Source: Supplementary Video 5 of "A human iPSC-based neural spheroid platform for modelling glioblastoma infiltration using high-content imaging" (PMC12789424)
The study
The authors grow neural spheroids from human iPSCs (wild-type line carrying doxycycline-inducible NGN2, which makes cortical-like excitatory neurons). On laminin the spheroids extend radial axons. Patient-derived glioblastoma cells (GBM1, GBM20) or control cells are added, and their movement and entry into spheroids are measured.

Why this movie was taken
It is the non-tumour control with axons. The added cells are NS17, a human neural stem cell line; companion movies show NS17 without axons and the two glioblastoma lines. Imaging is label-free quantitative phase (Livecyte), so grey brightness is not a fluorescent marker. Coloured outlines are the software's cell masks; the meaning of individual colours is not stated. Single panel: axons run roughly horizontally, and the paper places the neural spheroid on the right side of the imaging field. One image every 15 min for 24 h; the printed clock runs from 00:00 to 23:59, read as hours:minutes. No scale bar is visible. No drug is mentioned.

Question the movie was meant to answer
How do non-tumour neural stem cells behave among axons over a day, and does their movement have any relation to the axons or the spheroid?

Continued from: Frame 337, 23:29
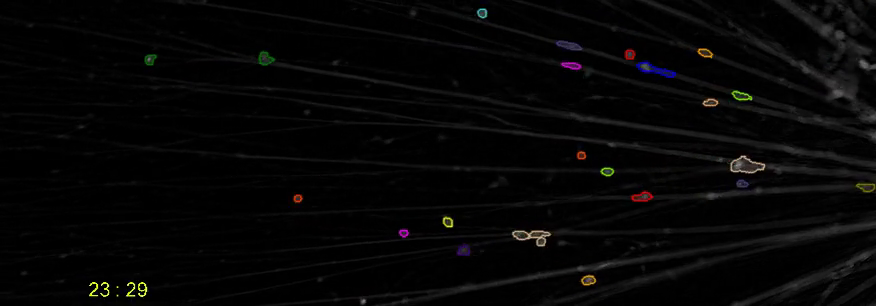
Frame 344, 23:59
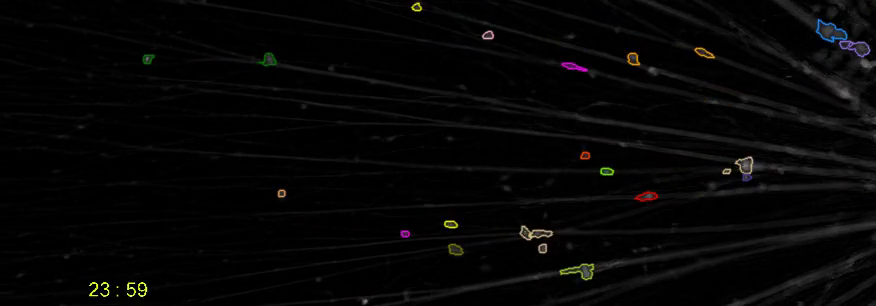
The bulky NS17 cell on the central fascicle ends the day by contracting. Its spheroidward front shortens by 23:44 and is drawn in by 23:59, while the dense core gains less than a fifth of the cell's earlier length, little more than the fascicle slides. Actomyosin contraction probably rounds the cell as its front adhesion fails, so my view that front adhesion was holding looks too strong. The small cell below moves up against it.

At the spheroid margin, the branched cell goes from broad to slender along its fascicle without clear entry. On the lowest side, a cell shifts sideways onto a thick fascicle, possibly engaging it; its long "tail" is probably fibre.

A far-field cell speeds outward by about two diameters, while an upper cell crosses axons by over two, mostly before 23:44.

Over the day, the non-tumour cells show intermittent crawling and some probable axon engagement. Much of the slow inward shift of bodies on fascicles matches the axons' own movement toward the spheroid, leaving no consistent attraction and no unambiguous invasion.

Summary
NGN2-induced neurons supply radial axon fascicles on laminin, and NS17 neural stem cells sit and crawl among them. Protrusion, adhesion and contraction are known crawling mechanics; here they are inferred from shape.

The array itself moves. All day, swellings on fascicles in the inner half slide toward the spheroid, about half a small-cell diameter per hour, while the outer third stays nearly still. Bodies attached to fascicles largely share this. The bulky cell on the central fascicle goes about three body lengths inward from 00:00 to 23:59, and axon swellings beside it go as far. It fell behind the swelling ahead of it until about 17:00 and gained on it afterwards, so real crawling is clearest after 17:44. The dense body near the spheroid glides evenly whatever its outline does.

Independent movement also occurs. One rounded body ran spheroidward between about 03:15 and 10:15, in bursts with pauses beside neighbours, faster than NS17 cells in the no-axon companion normally move. An outer-field cell travelled about eight diameters inward between 17:30 and 22:30, past a stationary neighbour and among still axons, then stalled at a thicker axon. The bulky cell contracted by 06:59 and re-spread by 08:59. At the margin, cells cycled between spreading and rounding (about 11:00–23:59) without visible deeper entry.

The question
The movie answers this partly. Non-tumour cells move intermittently, mostly near the axon axis, and some probably use axons: the bulky cell stays on its fascicle all day. Others cross axons (15:44, 23:59), so guidance is not strict. Displacement leans spheroidward, but most outlined objects in the inner field move at about the pace of the sliding fascicles, so the lean is largely carriage rather than shown attraction. Outward movers (13:29, 20:59, 23:59) also argue against uniform attraction, and cells entering from the far edge can only be seen moving inward. Invasion is not shown, although one plane cannot exclude it. Identity limits all this: most round bodies have about half the area of NS17 cells in the no-axon companion, so many may be fragments or parts of neurons, and slender outlines often follow fibres.

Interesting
First, why do the fascicles slide inward? Axons are contractile and hold tension in other systems (PMC5660205), and tension shapes bundling in explant cultures (PMC5478281); in growing neurites, material is reported to move forward instead (PMC5544698). Tension or pulling by the spheroid is likely but untested. The shift is sure, its cause is not. In the GBM1 companion with axons it is weaker, with one field each. Subtract swelling movement from cell tracks, cut fascicles by laser, or inhibit myosin II.

Second, the fast runner paused beside neighbours (06:59, 08:59), which could mean contact inhibition or brief adhesion. Confidence is low: few encounters, possible identity swaps, and it may not be a crawling NS17 cell. Label NS17 nuclei, compare speeds with and without contact, and block N-cadherin.

Third, the marginal cells (06:59 onward) may have emerged from the spheroid rather than being added NS17 cells, since few were evident there at 00:00 and nothing here is labelled. Confidence is low. Film spheroids without added cells, or label NS17 and neurons differently and image in depth.

